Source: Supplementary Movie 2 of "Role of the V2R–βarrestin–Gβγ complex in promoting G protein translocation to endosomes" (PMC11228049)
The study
The authors use energy-transfer sensors and biochemistry to ask how the vasopressin V2 receptor (V2R), βarrestin and G protein subunits associate and traffic in cells.

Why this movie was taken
It compares two live human cell lines, labelled in the frames: parental HEK293T (left) and total Gα KO cells lacking all Gα proteins (right). Both express βarrestin2-RlucII (luciferase donor), V2R-mTFP (intermediate) and Gγ2-YFP (acceptor), and are treated with 100 nM of the agonist vasopressin (AVP); the exact moment of addition is not stated. Luminescence microscopy; pseudocolour ('jet' map, blue low to red high) gives the BRET ratio, acceptor light divided by total light, per pixel. A higher ratio means more energy transfer among the tagged proteins. Brightness probably follows luminescence intensity, but this is not stated. The clock runs from 00:00:00 to 00:54:40, about 20 s per frame. No scale bar is visible in the end frames.

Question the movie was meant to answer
Does the BRET signal change over time with AVP, how fast and where in the cells, and does this differ between the two cell lines?

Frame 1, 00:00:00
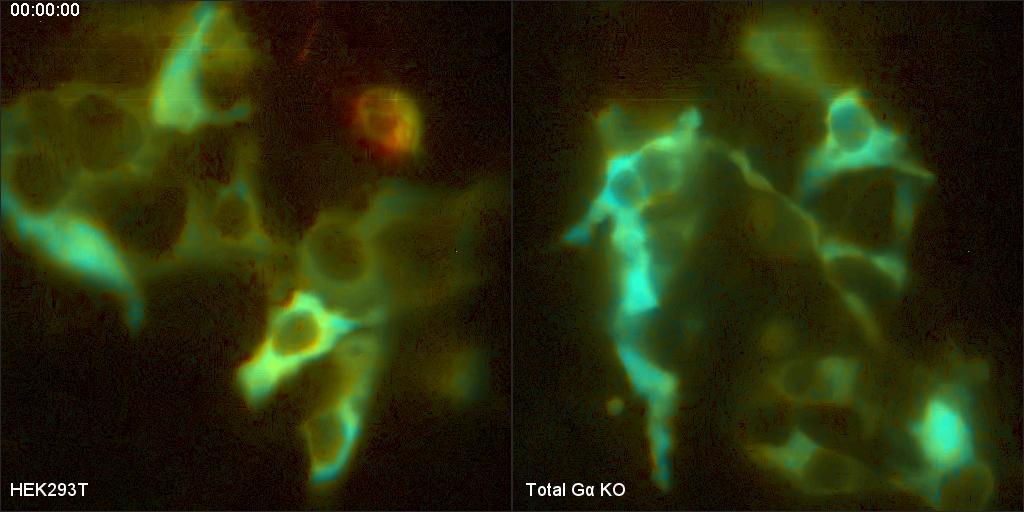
The V2 receptor is a Gs-coupled receptor. Vasopressin binding normally makes it activate Gαs, releasing Gβγ and raising cAMP. Receptor kinases then phosphorylate its tail, and βarrestin2 moves from the cytosol to the receptor, follows it into endosomes and stays bound unusually long. In other work, some internalised receptors hold βarrestin and G protein together. Here, βarrestin2-RlucII can pass energy through V2R-mTFP to Gγ2-YFP, so a rising ratio should report all three coming close, though direct luciferase-to-YFP transfer could contribute. The Gα-null cells test whether this assembly needs Gα, or whether Gβγ and βarrestin can gather at the receptor without it.

Both lines look largely unassembled now. Most cells have low to intermediate ratios, and their light fills the cytoplasm around dimmer nuclei, as expected for βarrestin2, which is exported from nuclei. No high-ratio membrane outline or endosome-like puncta stand out. Brightness differs greatly between neighbours, probably reflecting uneven expression. Some parental cells sit slightly higher than the knockout cells, but this variation prevents a firm comparison. One rounded parental cell already has a high ratio, perhaps because it is unhealthy or has an unusual donor-to-acceptor balance. One-sided ratio fringes may be channel misalignment rather than recruitment. This looks like a baseline, although AVP timing is unknown.

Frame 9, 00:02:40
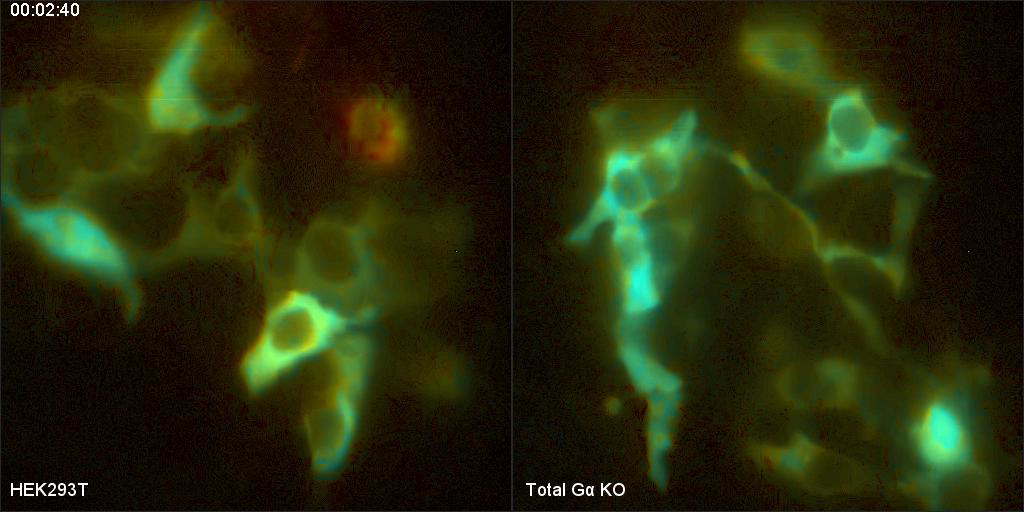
Neither cell line shows convincing assembly of βarrestin2, V2R and Gγ2 yet. The ratio stays low to intermediate in parental and Gα-null cells, with small drifts in both directions, and donor light still fills the cytoplasm around darker nuclei rather than gathering at the cell edge or in puncta. In other work, vasopressin draws βarrestin to V2R-bearing plasma membrane over minutes, with a maximum at about 10 min (PMC10586804). These cells therefore probably have not met the agonist, or the complexes are too few to stand out from the cytosolic donor pool.

The main change is a gradual loss of light from faint, spread parental cells, clearest in the broad, thin cell beside the brightest one. Substrate consumption, focus drift or withdrawal of that thin edge could each explain this; it is not evidence of βarrestin leaving. The rounded high-ratio parental cell dims and turns patchy too, but it loses about as much light as the wedge cell, the thin cell and the cell below the brightest one (roughly 13 to 17%), so its fading is no special sign of ill health.

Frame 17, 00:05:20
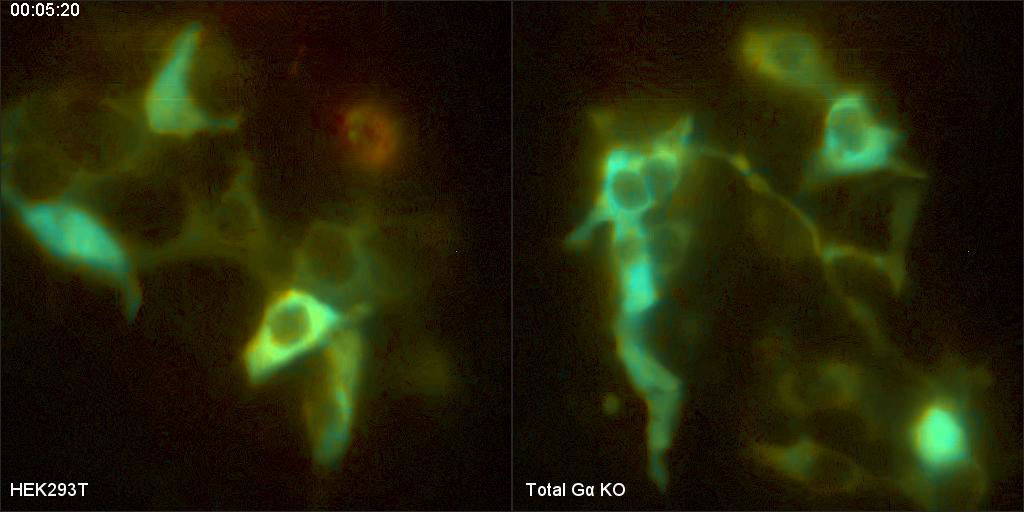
The sensor still reports no clear gain in βarrestin2-V2R-Gγ2 proximity in either cell line. The brightest parental cell keeps its intermediate ratio throughout the cytoplasm, with its nucleus still dark, and most Gα-null cells stay lower. The compact, bright Gα-null cell, the column and the lobed cell drift up by only about 1 to 2% of the ratio scale, as does the parental cell below the brightest one. So small a shift, shared by cells with and without Gα, need not be a receptor response. Donor light forms no convincing membrane rim or endosome-like puncta, so most βarrestin2 is probably still cytosolic. This fits cells that have not yet met vasopressin, or an early response hidden by that pool.

What changes is cell shape. The parental cell below the brightest one narrows over the first minute or two, and its once-distinct dark nucleus becomes hard to see. Ordinary cytoskeletal contraction that thickens cytoplasm over the nucleus could do this, as could a focus shift; neither implies βarrestin2 entering the nucleus. The rounded high-ratio cell keeps fading, in step with its neighbours, and its ratio is steady.

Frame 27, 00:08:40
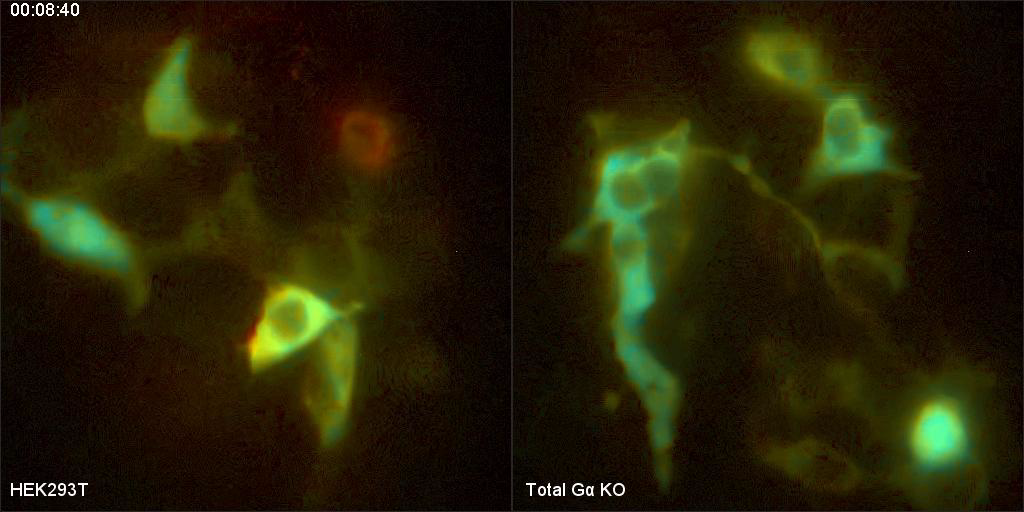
The parental cells are starting to bring βarrestin2, V2R and Gγ2 closer together. From about six minutes on the clock, the ratio turns upward in the brightest cell, the cell below it, the wedge-shaped cell and even the rounded high-ratio cell, by about 4 to 6% of the ratio scale in three minutes, and somewhat less and slightly later in the spindle-shaped cell. A turn shared by cells of such different brightness and starting ratio suggests a common trigger, probably vasopressin added shortly before. The Gα-null cells rise about half as much or less, and the column and lobed cell only continue a drift that had already begun. If this difference grows, it would suggest that Gα helps the assembly.

The parental rise is diffuse, without endosome-like puncta, so it does not show where complexes form. The strongest gain is a high-ratio fringe along one side of the brightest cell. That cell also narrows on the fringed side, so movement or channel misregistration explains the fringe better than polarised recruitment.

Faint cells dim in both lines, which now favours substrate consumption over withdrawal of one thin edge. Fading light could also bias the ratio upward.

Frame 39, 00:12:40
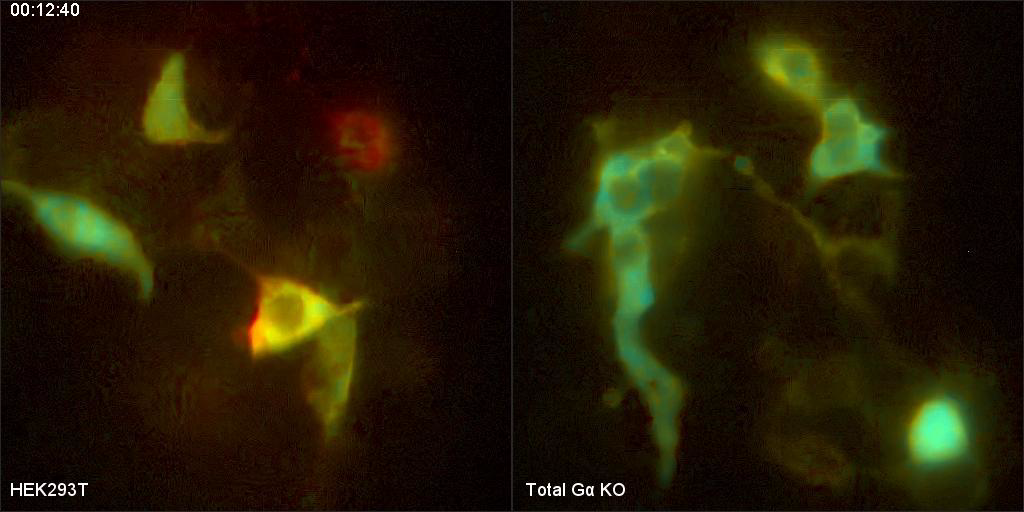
The parental cells now respond together: βarrestin2, V2R and Gγ2 are coming closer in all five that can be followed. The brightest cell rises fastest, at about 2% of the ratio scale per minute, across the cytoplasm and even over the nucleus; the wedge cell, the cell below the brightest one, the spindle cell and the rounded cell all climb at about 1% or more per minute. In the Gα-null line, the column and lobed cell keep drifting at about 0.5% per minute, while the uppermost and compact bright cells stay flat or dip slightly. The fast response is therefore a feature of the parental line, and the knockout cells do not share it so far. That suggests Gα is needed for rapid assembly with Gγ2, although only a few cells are seen and their expression is not matched.

A rise over minutes would fit vasopressin-bound receptors gathering βarrestin2 near Gβγ at the plasma membrane, blurred by out-of-focus light. No puncta show where complexes form. Because the flat knockout cells are filmed in the same way, drift from fading light cannot account for the parental burst.

The brightest cell also extends a small, dim, high-ratio bulge beside its fringe, probably a bleb or thin protrusion. Cell motion or misregistration still prevents calling it polarised recruitment.

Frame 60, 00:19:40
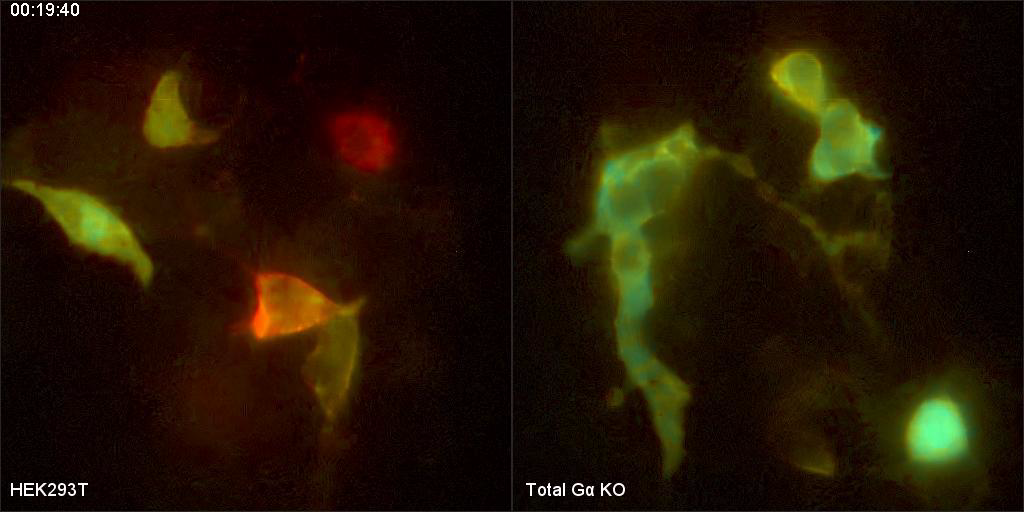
The parental cells complete a burst of βarrestin2-V2R-Gγ2 assembly, probably because vasopressin-bound receptors have drawn βarrestin2 to membranes that also hold Gβγ. The ratio rises fast until about 15 to 17 minutes, then slows in every parental cell. The spindle cell follows the brightest one by about two minutes, so the response is nearly synchronous. In other work, βarrestin at the plasma membrane peaks about 10 minutes after vasopressin (PMC10586804), so this timing fits assembly at the cell surface if the agonist arrived near the start of the rise. In the brightest cell the edge becomes a thin high-ratio outline, and the nucleus, once about half as bright as the cytoplasm, reaches about three quarters of it. That is expected if βarrestin2 leaves the cytosol for the plasma membrane.

The Gα-null cells show no such burst. The column and lobed cell continue their slow, even drift, and the uppermost and compact cells gain only 1 to 2% of the scale in seven minutes. The uppermost cell does gain a clearer rim, but its edge-to-interior ratio difference is about what it was at the start. Edges sharpen in both lines, so a focus change may contribute to the rims. No endosome-like puncta are convincing yet, so internalisation remains unshown.

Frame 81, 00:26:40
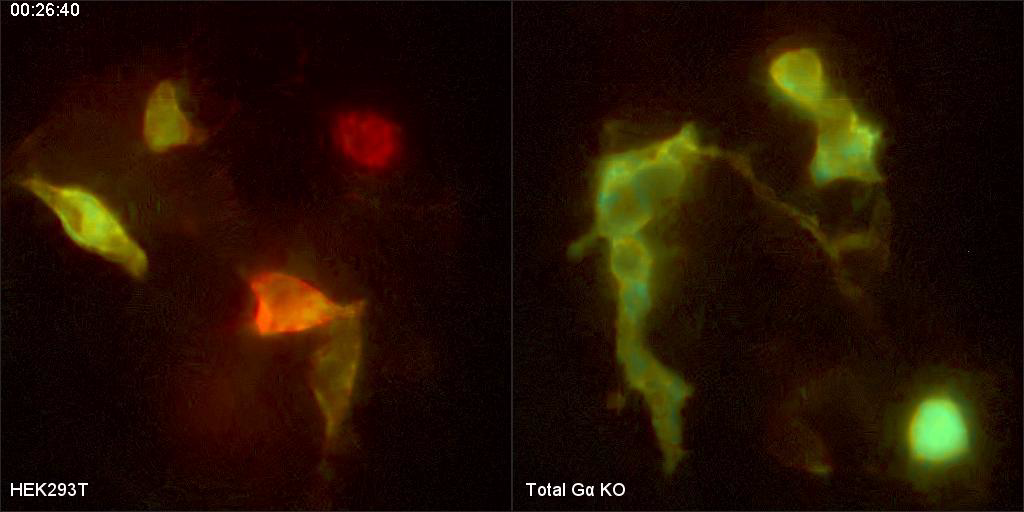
The parental burst is over, and both lines now creep upward at nearly the same slow pace, about 0.3 to 0.5% of the ratio scale per minute in most cells. The Gα-null column and lobed cell climb no faster than before, and the compact cell joins them. A rise so steady, and so similar with and without Gα, does not look like a receptor response. In the study's other movie, the panels labelled D, DI and DA, probably cells lacking one or two sensor parts, drift at 0.2 to 0.4% per minute, while the full set rises several times faster at first. Most of the knockout climb may therefore be drift from fading light or substrate rather than βarrestin2 meeting V2R and Gγ2, although slow, weak assembly cannot be excluded. Values are slightly higher at the column's edges than inside, but they were so from the first frame.

In the parental line, the spindle cell gains a sharp outline and a dim, probably nuclear, area as it narrows and its ends draw in, which fits βarrestin2 held at the plasma membrane or a sharper focus. The brightest cell has nearly plateaued, and the wedge cell shrinks and dims. Endosome-like puncta are still not convincing.

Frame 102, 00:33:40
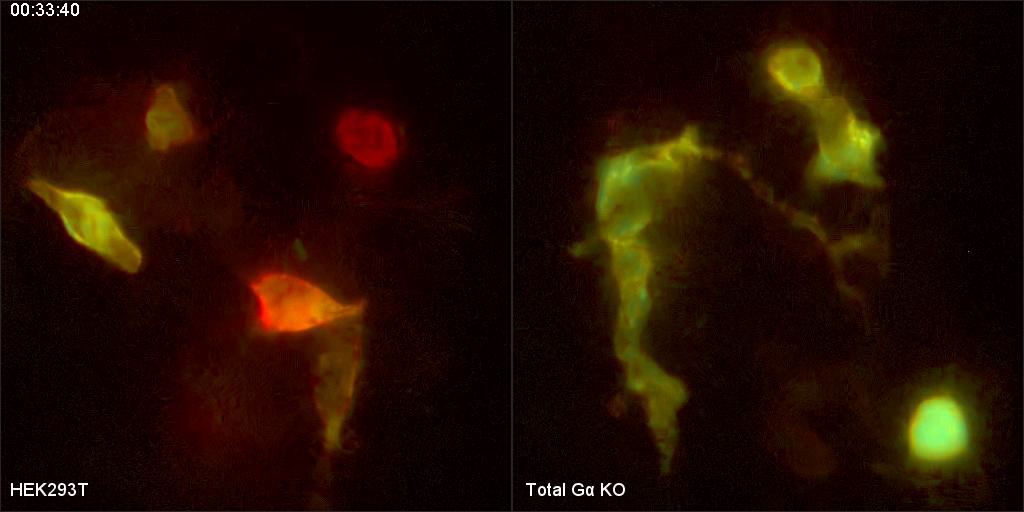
Neither line shows a new response; all the Gα-null cells and most parental cells keep drifting upward together. The column, the upper pair and the compact bright cell each gain about 3% of the ratio scale in seven minutes, and so do the parental spindle cell and the cell below the brightest one. The gap opened by the parental burst thus closes little, and the shared pace supports drift with fading light over slow recruitment in the knockout cells.

The uppermost rounded Gα-null cell develops a clearer rim around a dimmer centre, which fits βarrestin2 at the plasma membrane, though cytoplasm around a nucleus in better focus would look similar. The lobed cell starts to concentrate light in a small patch near its outer edge while the rest of it dims. The column narrows and its rounded cell outlines blur, so the cells are changing shape as well.

In the parental line, the brightest cell holds its high ratio. A sustained signal fits V2R's long-lived hold on βarrestin, but no distinct endosome-like puncta show where those complexes reside. The wedge cell gains most, about 5%, as it contracts and dims, so fading light may explain part of that.

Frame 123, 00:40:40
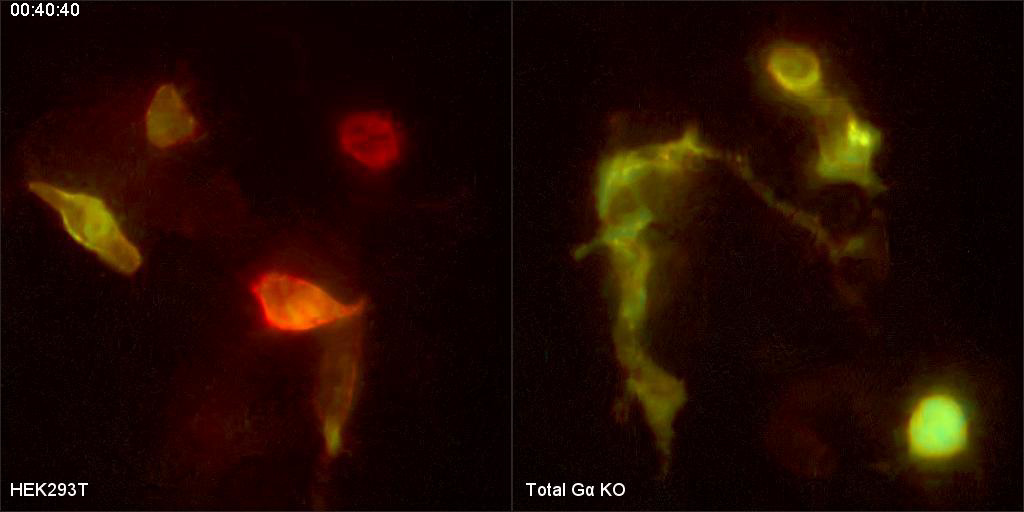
The brightest parental cell holds the level it reached during the burst, while the other parental cells and the Gα-null cells go on drifting upward by about 1 to 3% of the ratio scale. The compact bright knockout cell gains as much as the column and keeps a lower-ratio core, a difference from its edge that it has had from the start. Nothing here marks a new step of βarrestin2-V2R-Gγ2 assembly in the knockout cells.

The lobed Gα-null cell's patch near its outer edge brightens while much of the cell dims. Its ratio does not rise and stays below that of the rest of the cell. Clustered receptor–βarrestin–Gβγ complexes would be expected to do the opposite, so a thickened fold or a retracting, piled-up edge is more likely.

The parental spindle cell shows a ring around a small dim centre. Perinuclear endosomes holding βarrestin2 are possible, but cytoplasm around a nucleus in sharper focus is at least as likely. Its outer edge stays a bright line, so some βarrestin2 probably remains at the plasma membrane. The brightest parental cell has mottled cytoplasm but no distinct puncta, so internalisation remains unproven.

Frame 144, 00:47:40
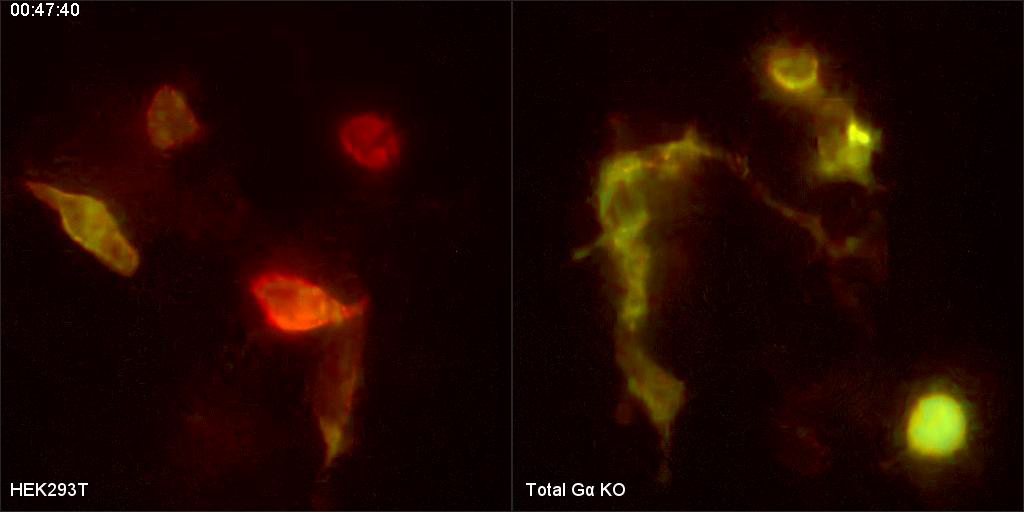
The slow upward drift continues alike in both lines, at about 2 to 4% of the ratio scale in seven minutes. The compact bright Gα-null cell keeps the pace it has had since about 20 minutes, so the loss of its low-ratio core is the end of a steady climb rather than a late start. Because this cell stays bright, loss of its light alone is a poor explanation, but its rate matches the rest of the field, so change in the substrate or background fits better than new βarrestin2-V2R-Gγ2 complexes.

The lobed Gα-null cell's patch brightens a little more as the cell shrinks, and its ratio remains below that of the rest of the cell, which still favours a fold or retracting edge. The uppermost cell's light draws into a crescent on the side facing the lobed cell. Small bright spots become visible along the column's upper arm; they could be membrane clusters or endosomes, or ruffles in a contracting edge, and their ratio is like that of the arm around them.

In the parental line, the cell below the brightest one rises along its length, leaving lower values near its tip. The brightest cell stays high, while a rounded dim area emerges beneath its rim, most likely the nucleus. The spindle cell's perinuclear ring fades, weakening the endosome reading.

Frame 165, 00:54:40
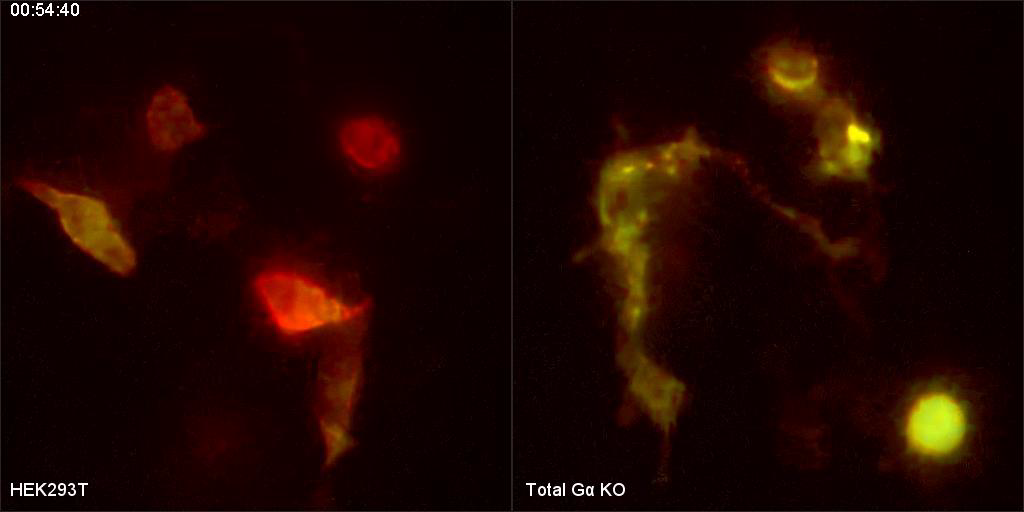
Both lines drift upward to the end without any late burst of βarrestin2-V2R-Gγ2 assembly. The Gα-null cells gain about 2 to 3% of the ratio scale, like the parental spindle cell, and the compact cell's low-ratio core has almost gone. Small bright spots remain along the column's upper arm, most of them in the places where they stood seven minutes earlier. They are the best candidates for endosomes or membrane clusters holding βarrestin2, but their ratio is no higher than that of the arm around them, so they do not show Gγ2 gathering there; ruffles or folds in a contracting edge could look alike. The thin process from that arm is now finely beaded and dim.

In the parental line, the brightest cell stays high with only a slight further gain, and the wedge cell climbs as it dims, so fading light may contribute there. The lasting difference between the lines is the fast parental burst of the first 15 to 17 minutes, which no followed Gα-null cell shows. End values separate the lines less well, because the spindle cell started low and finishes only a little above the highest knockout cell. The movie therefore favours a need for Gα in the rapid response, with too few cells to be sure.

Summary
Vasopressin-bound V2R normally activates Gαs, is phosphorylated and recruits βarrestin2. Here the ratio reports βarrestin2-RlucII, V2R-mTFP and Gγ2-YFP coming close. Until about 00:05:20, donor light filled the cytoplasm around dark nuclei and ratios were steady or drifted slightly in both lines. From about 00:06:00 all five parental cells that can be followed rose nearly together, at about 1 to 2% of the ratio scale per minute, with midpoints between 10 and 14 minutes, and slowed by about 00:17:00. The brightest cell's edge sharpened and its nucleus lost contrast, which fits βarrestin2 moving to membrane-bound receptors; it then stayed high to the end. The Gα-null cells showed no such burst. They drifted upward at about 0.5% per minute or less, two of them flat while the parental cells rose. After 20 minutes both lines crept upward at similar rates. Gα therefore probably matters for rapid assembly with Gγ2. Cells in both lines narrowed or drew in, and faint cells disappeared as light faded. Bright spots appeared late in Gα-null cells, but endosomal location was not established.

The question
The movie answers the question partly. The parental signal rises within minutes (00:08:40 to 00:19:40) and is sustained; the Gα-null signal only drifts (00:00:00 against 00:54:40). In the study's other movie, panels labelled D, DI and DA, probably lacking one or two sensor parts, drift at 0.2 to 0.4% per minute, and the full set rises several times faster at first. Most of the knockout climb can thus be explained without assembly, though a slow, weak response cannot be excluded. The rise spreads through whole cells, with a sharper outline in some; endosomes are not resolved. A true latency cannot be given because the time of AVP addition is unknown. With few cells, uneven expression and no vehicle control shown, a requirement for Gα is favoured rather than proven.

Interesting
First, nuclei in the Gα-null column also lose some contrast between about 00:05:20 and 00:12:40, as in the brightest parental cell, but without a ratio burst. Perhaps βarrestin2 still reaches the receptor while Gγ2 does not join it. In other work, βarrestin is recruited to several other receptors without functional G proteins (PMC5780443). Shape or focus change could also do this, so confidence is low; a βarrestin2–membrane sensor and Gγ2 localisation in both lines would test it.

Second, the Gα-null lobed cell gathers light into a persistent bright patch (00:33:40 to 00:54:40), and spots appear along the column's upper arm. The patch has a lower ratio than the rest of its cell and the spots are no higher than their surroundings, so folds are at least as likely as receptor complexes. Confocal imaging with endosome and membrane markers, with and without blocked endocytosis, would decide.

Third, cells in both lines become more compact, partly before the ratio rises. This suggests contraction or stress that does not need Gα, perhaps from substrate or imaging conditions. I am fairly sure of the shape change but not its cause; vehicle, substrate-free and untransfected controls would help.

